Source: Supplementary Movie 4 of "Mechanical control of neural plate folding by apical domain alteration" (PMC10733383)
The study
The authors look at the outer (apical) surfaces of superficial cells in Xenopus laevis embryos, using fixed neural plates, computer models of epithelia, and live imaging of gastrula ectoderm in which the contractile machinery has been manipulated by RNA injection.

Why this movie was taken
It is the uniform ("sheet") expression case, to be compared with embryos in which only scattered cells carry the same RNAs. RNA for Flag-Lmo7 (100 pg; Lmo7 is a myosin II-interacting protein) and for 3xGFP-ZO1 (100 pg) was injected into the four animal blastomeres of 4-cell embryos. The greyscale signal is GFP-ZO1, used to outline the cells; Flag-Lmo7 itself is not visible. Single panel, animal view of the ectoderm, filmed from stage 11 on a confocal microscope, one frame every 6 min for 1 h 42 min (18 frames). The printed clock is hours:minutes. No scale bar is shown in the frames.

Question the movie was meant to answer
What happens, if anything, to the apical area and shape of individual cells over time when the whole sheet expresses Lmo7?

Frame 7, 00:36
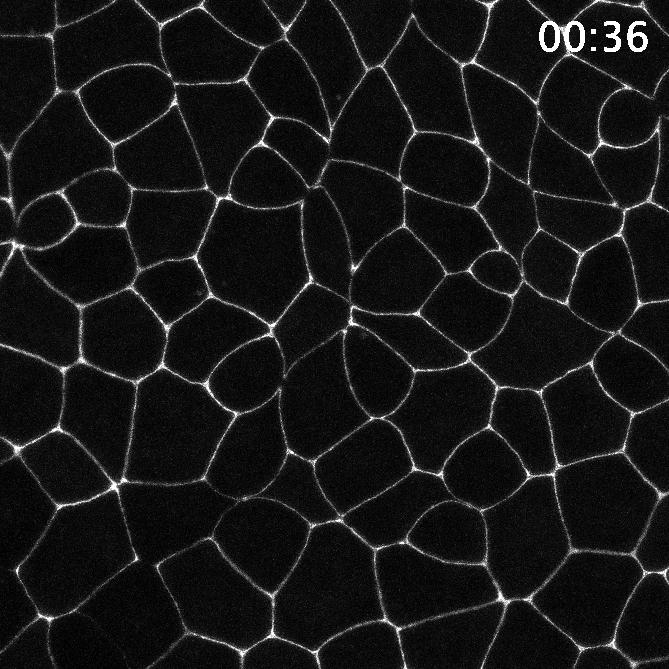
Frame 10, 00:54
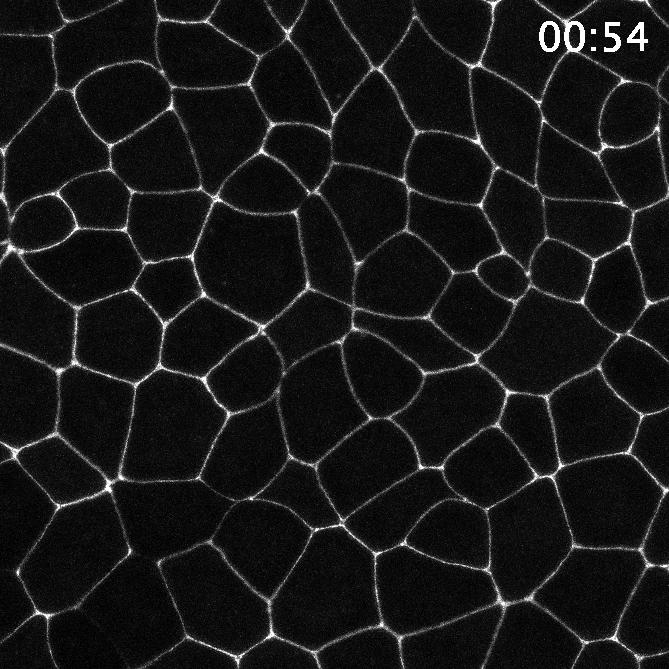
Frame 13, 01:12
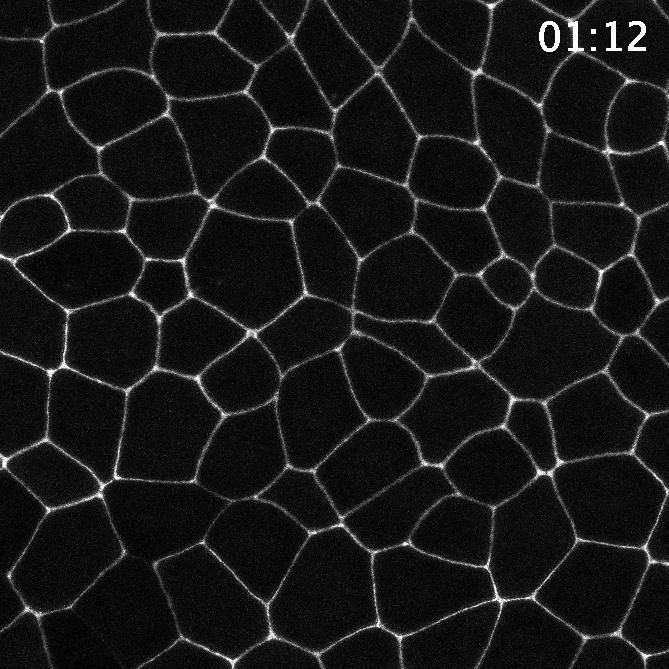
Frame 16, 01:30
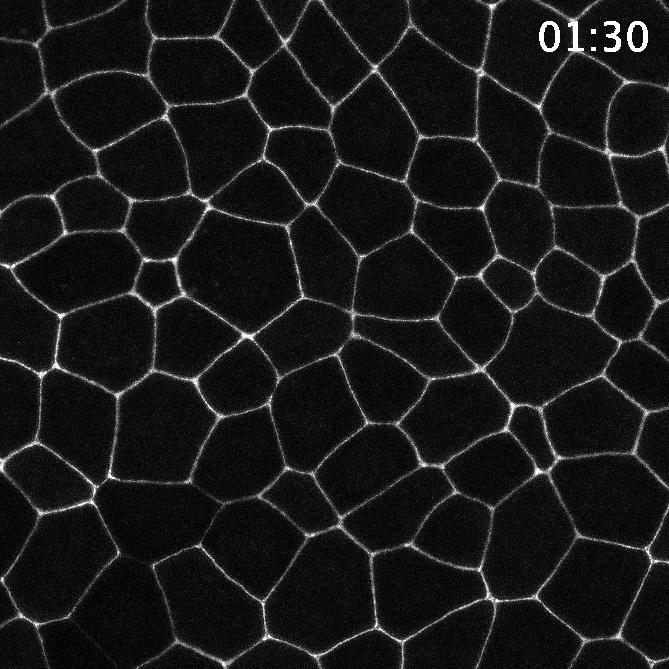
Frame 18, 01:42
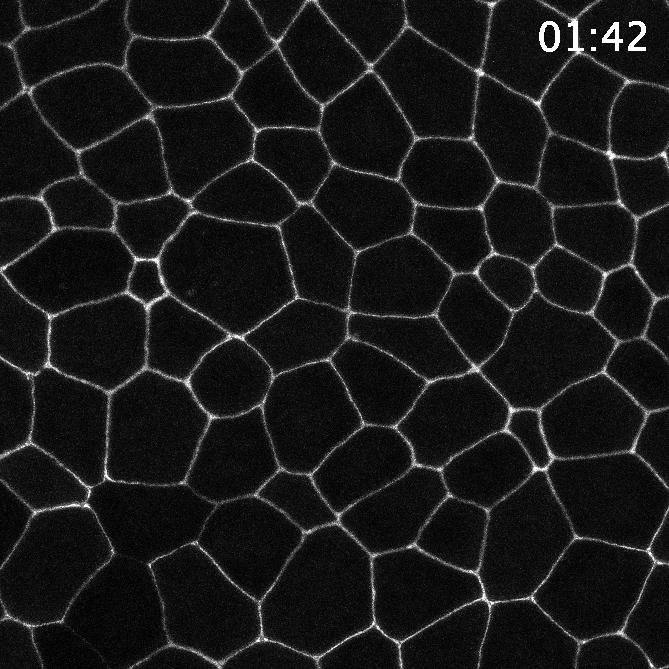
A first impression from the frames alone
A few cells constrict strongly and progressively in a sheet that was injected uniformly. Three undivided cells shrink for an hour or more without furrowing, while most cells hold or gain area and large neighbours stretch. Two of the three are adjacent. The cells were not the smallest at the start. This looks like symmetry breaking, in which early differences in contractility are amplified because neighbours yield. Uneven RNA inheritance could equally pre-select the winners. Flag-Lmo7 is not visible, so its role is not shown.

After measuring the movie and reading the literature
Few cells shrink in an evenly injected sheet
In one frog embryo skin sheet injected evenly with the contractility factor Lmo7, 5 of 36 tracked undivided cells shrank steadily by more than a fifth while most held their size, but the source paper already reports, plots and colour-marks these cells, and why these cells shrink remains untested.

A cell shrinks its outer face when its actomyosin ring pulls harder than its neighbours resist. In a sheet where every cell received the same contractile trigger, the reader saw three undivided cells that kept shrinking.

What could not be tested comes first. Lmo7 is invisible here, so dose and myosin cannot be compared with later shrinkage; there is no matched confocal control; and the one testable part of the mechanism, neighbours yielding, came out negative.

The observation itself is sound. Of 36 undivided cells tracked through all 18 frames of this one embryo, 5 lost more than 20%, 6 gained more than 20% and 25 held, with summed area up 3%. The pentagon ended at 0.36 of its starting area, the wedge at 0.37 and the cell above the pentagon at 0.59, falling gradually after about half an hour without furrowing. My earlier sixth shrinker had in fact divided and is withdrawn. The three were not the smallest at the start.

The embellishments fail. Neighbours of the shrinkers did not gain more than other cells (medians 1.12 v 1.11, p=0.85), and only 1 of 11 gained more than 20%, against 5 of 20 elsewhere. One adjacent pair among three cells arises by chance 26% of the time. Gainers instead tend to start small with a dim junction, and several look like recent daughters re-spreading (inferred).

By eye, strong constriction recurs in two other Lmo7 movies and is absent from sampled frames of one GFP-ZO1 control. The paper's own counts agree.

Symmetry breaking is therefore neither shown nor excluded. Evidence on dose conflicts. ZO1 brightness does not predict shrinkage. In Movie 2, 7 marked constrictors had less interior GFP-Lmo7 than 6 marked expanders, but did not differ from 29 unmarked cells, and the effect faded by frame 3. In Supp Fig 10, however, the brighter isolated cells appear to collapse most.

The source paper has the finding already. Fig 6b-c' is this movie, with red dots on all 5 of my shrinkers and one more; Fig 6h-j plots and counts them. The text attributes expansion to pulling by constrictors, the Discussion weighs stochastic selection against prepattern, and reviewer 2 asked why only few cells constrict. This is a real, already published result whose selection rule is open, as the authors say.

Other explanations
1. Uneven dose selects the shrinkers (about 0.3).
For: 'uniform' cells differ in brightness. In Supp Fig 10c-c'' the brighter isolated GFP-Lmo7 cells look like the ones that collapse most, by eye.
Against or uninformative: frame-1 interior ZO1 (a weak proxy) does not predict area change in 36 cells (rho 0.08, p=0.62), nor does border ZO1 (rho -0.26, p=0.13; the earlier p=0.049 vanished once the two dividing cells were removed). In Movie 2 the 7 marked constrictors had lower frame-1 interior GFP-Lmo7 than the 6 marked expanders (0.90 v 1.04, p=0.0012), but did not differ from 29 other cells (0.90 v 0.94, p=0.25), and the effect faded by frame 3 (p 0.035-0.073; fixed sampling points). Interior haze is not junctional dose.
2. Cell-cycle state (about 0.15 for selecting shrinkers). Gainers start smaller than unchanged cells (median 3768 v 6452 px), with dimmer weakest junctions (53.5 v 76); ratio v weakest junction rho -0.39, p=0.019. Several look like recent daughters or wedges beside them (inferred). This explains gainers better than shrinkers.
3. Spontaneous constriction or ingression without Lmo7 (about 0.12). A few CAAX control cells shrink; no cell is lost in this movie.
4. Division or tracking artefact (<0.02 for the three named cells): it did explain my former sixth shrinker.
5. Focus or projection artefact (<0.03): gradual decline, sharp borders.
Percentages for selection are not exhaustive; endogenous prepattern also remains possible.

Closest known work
Nearest: PMC10733383 (source paper, opened): same movie, same cells, same proposed mechanism, same open question. What is left as new: only small negative checks (no measurable neighbour gain or clustering in 36 cells of one embryo).
PMC8284804 (opened, passages read): Drosophila ventral furrow, scattered constrictions linking into chains by tensile feedback. Same: a subset constricts first. Differs: patterned mesoderm, correlated chains; I find no significant clustering.
PMC12448316 (opened, passages read): active Mrtfa reduces apical area in 46% of expressing Xenopus ectoderm cells, more shape change beside wild-type cells. Different inducer and mechanism.
PMC9188752 (Matsuda 2022, Lmo7 and myosin II): tried, not in the open collection.
PMC7349681 (extrusion symmetry breaking): seen in search only.

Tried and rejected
First count of 6 of 38 shrinkers: rejected, one had divided; recount 5 of 36.
Neighbour stretch: not significant (p=0.54 and 0.85).
Clustering: not significant (p=0.23).
Initial size v area change: rho -0.29, p=0.09; formerly p=0.035 with dividing cells included.
Border ZO1 as predictor: p=0.13, formerly 0.049.
Segmentation of Movies 2 and 3: two methods gave about 400-1200 fragments per frame, discarded.
No multiple-test correction was applied.

